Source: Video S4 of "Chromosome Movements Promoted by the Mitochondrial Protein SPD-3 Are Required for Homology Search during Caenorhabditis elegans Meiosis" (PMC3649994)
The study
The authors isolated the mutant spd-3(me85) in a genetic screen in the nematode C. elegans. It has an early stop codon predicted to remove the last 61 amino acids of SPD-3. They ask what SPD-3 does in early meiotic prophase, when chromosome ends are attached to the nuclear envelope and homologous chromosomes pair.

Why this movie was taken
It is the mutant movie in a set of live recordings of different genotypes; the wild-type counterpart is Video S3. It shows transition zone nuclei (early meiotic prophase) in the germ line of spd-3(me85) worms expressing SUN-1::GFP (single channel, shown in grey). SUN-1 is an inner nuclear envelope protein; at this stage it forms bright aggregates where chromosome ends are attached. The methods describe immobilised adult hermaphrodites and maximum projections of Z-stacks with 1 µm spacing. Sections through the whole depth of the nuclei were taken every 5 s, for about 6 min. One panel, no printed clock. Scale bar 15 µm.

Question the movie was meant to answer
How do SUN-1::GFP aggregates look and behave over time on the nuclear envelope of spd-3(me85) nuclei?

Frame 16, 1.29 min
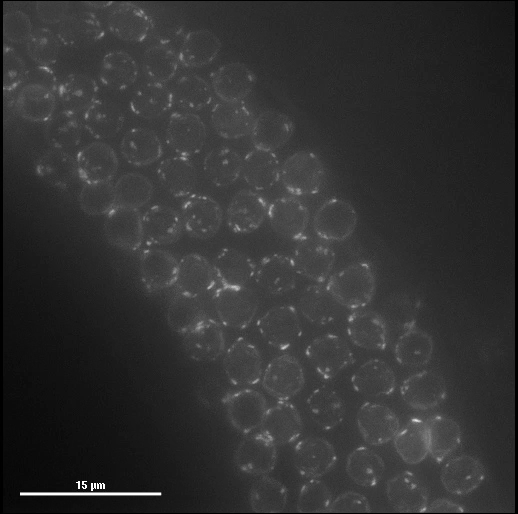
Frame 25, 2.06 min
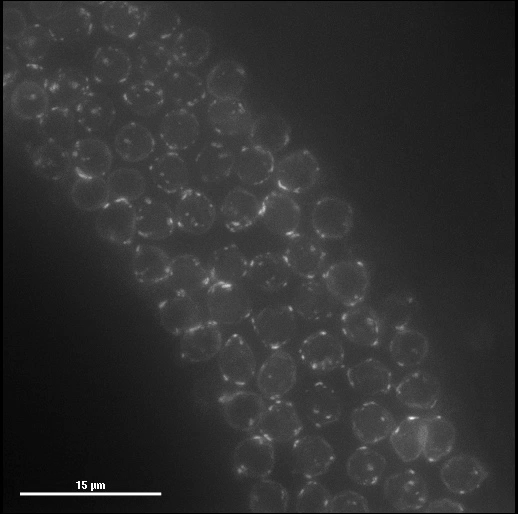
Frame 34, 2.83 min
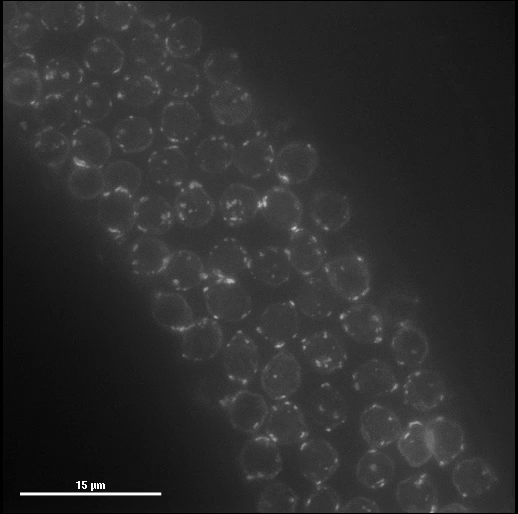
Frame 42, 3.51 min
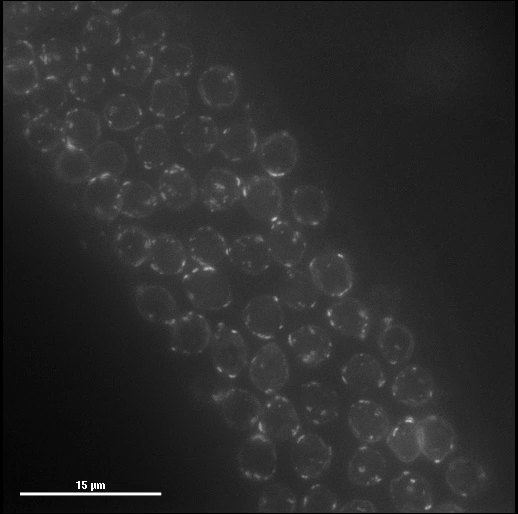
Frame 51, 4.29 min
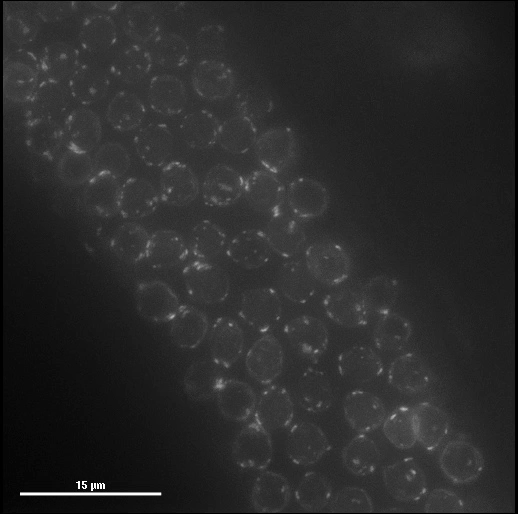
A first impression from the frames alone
Same side of one mutant nucleus is drawn out twice, by a run at wild-type speed and minutes later by a brief pull. Seen: a SUN-1 aggregate travels along the envelope by about 0.94 min and the interior-facing side is drawn to a point. The taper is still visible at 1.37-1.54 min, when SUN-1 at the tip looks fainter and more diffuse. Near 4.46 min the same side juts out again under a bar and then rounds within about 15 s. Most other foci keep their places. Inference: in spd-3(me85) the frequency of motor engagement may fall more than the force of each pull. The repeated site suggests a persistent microtubule track or a cytoplasmic anchor facing that side. The two relaxation times also differ, so the first deformation may be held after the run ends. Alternatives are crowding and tissue strain.

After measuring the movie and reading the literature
One chromosome-end patch twice reshapes its nucleus
In one nucleus of a worm mutant whose chromosome ends mostly stay put, a single patch of the chromosome-anchoring protein SUN-1 made two quick runs about three and a half minutes apart, and each time the nuclear wall jutted out under it on the same side.

In early meiosis chromosome ends are held at the nuclear envelope by SUN-1 patches that cytoskeletal motors pull along. In spd-3(me85) most patches jiggle in place. The first reader noticed one nucleus whose inner-facing side was drawn out twice. This is visible, in 2 events by 1 patch in 1 nucleus. The tests that would settle the cause (a motor or microtubule marker, fast 3D imaging, a blinded count per genotype) could not be run here.

The patch creeps along the upper left rim, then runs in frames 9-13 through about 53 degrees relative to another aggregate, its fastest step about 0.21 um/s. It becomes a straight bar with a corner of the envelope at its leading end. It slides part of the way back over about 45 s with the corner. At frames 52-53 it runs about 20 degrees the same way at about 0.17 um/s, a jut appears, and the side is round by 55-56.

The measurements of shape are weaker than the pictures. Patch distance from the nuclear centre rises only in frames 13 and 16 and not in the second event, and an outline measure failed to pick out the event frames. The two recovery times, about 50 and 10 s, come from a radius that follows the patch, so they partly restate how long it stayed. In the second event the neighbours moved with the nucleus; in the first there was some relative motion.

The kymograph shows one unbroken patch through both events. The repeated site therefore needs no fixed track or anchor, though these are not excluded.

Focus-tipped corners also occur in the one wild-type movie. I saw none in one crop each of dhc-1 RNAi and sun-1(jf18), sampled every fourth frame. A tracker ranks run frequency control and wild type, spd-3, dhc-1, sun-1(jf18), but in the target nucleus it misses the second event and reports runs the kymograph does not show. The idea that frequency falls more than force is untested.

The source paper reports 0.82% of spd-3 aggregates at 160 nm/s or more against 10% in wild type and suggests residual dynein motion; Figure 6 plots the small fast tail. I opened Figures 4 and 6 only; Figure 7 and Text S1 remain unread. Baudrimont and colleagues (2010) already described a moving SUN-1 patch deforming the envelope in wild type.

My judgement: an ordinary patch-led pull surviving in a low-motility mutant, probably by residual dynein (inferred, about 0.7). What is left as new is one patch doing it twice, in one nucleus.

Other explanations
1. Persistent track or cytoplasmic anchor facing that side (first reader). For: 2 of 2 excursions go the same way and end within about 20 deg (-197 and -180). Against: one resident patch suffices; starts differ (-130, -159). No microtubule label. About 0.25 as an added element, not exclusive of the main explanation.
2. Tissue strain or crowding. For: the gonad drifts; in event 1 the left neighbour moved about 3 px leftward relative to the target at frame 12, after about 2 px the other way at frame 11. Against: in event 2 neighbours and target co-move within about 1-2 px. About 0.1.
3. Patch sliding over an already elongated or angular nucleus, with little new pulling. For: patch distance from centre is unchanged in event 2. Against: the outline visibly changes at 11-13 and 53-55. About 0.1.
4. Nuclear rotation. For: the marker swings -59 to -76 to -51 deg over frames 9-14 and the small second focus moves by up to about 16 deg. Against: the patch still runs about 53 deg relative to the marker, and about 23 deg in event 2 with the marker steady. About 0.05.
5. Overlapping neighbour or projection. Against: unbroken patch, neighbour foci separately visible. About 0.05. Motion during the Z-stack may exaggerate the straight bar.

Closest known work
Nearest: PMC2991264 (Baudrimont 2010; opened): in wild type, a SUN-1::GFP patch moving at the periphery pulls chromatin outward, deforming and bulging the nuclear membranes (Figure 1A); about 10% reach high speed; occasional long travels. Same reporter, stage and phenomenon. Left as new: one patch doing it twice, in spd-3(me85), n = 1 nucleus.
PMC3649994 (source; opened): same mutant and movie, speeds and arcs; no deformation found in what I read.
PMC10337908 (opened by keyword): envelope deformations at SUN-1/ZYG-12 caps after LMN-1 depletion; late prophase, lamin loss.
PMC5920155 (opened by keyword): no match for deform, protrusion or nuclear shape.
PMC9908027, PMC9140367, PMC11252379: search hits only, not opened.

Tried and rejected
Outline deviation from a circle: did not separate event from quiet frames (baseline maxima mostly 1-5 px; up to 6.6 px at frame 64). Counts against any strong measured claim of protrusion.
Patch distance from centre: rises only at frames 13 and 16, not in event 2.
Run counter, version 1: missed both target events by link swaps; its run counts are rejected.
Version 2: near the target it finds a run from frame 7 (1.55 um), roughly event 1, misses event 2 and also reports runs from frames 33 and 45 that the kymograph does not show, so it both misses and invents runs. Runs per 10 focus-min: control RNAi 1.97, wild type 1.64, spd-3 0.87, dhc-1 0.34, sun-1(jf18) 0.07, azide 0.03; steps above 0.16 um/s 8.2, 6.9, 4.1, 2.0, 0.8, 0.2%. One movie per genotype. Equal run speeds across genotypes are set by the 1.5 um/15 s threshold and cannot support 'frequency falls more than force'. My 4.1% also differs from the paper's 0.82% above 160 nm/s; methods differ and mine includes linking errors.

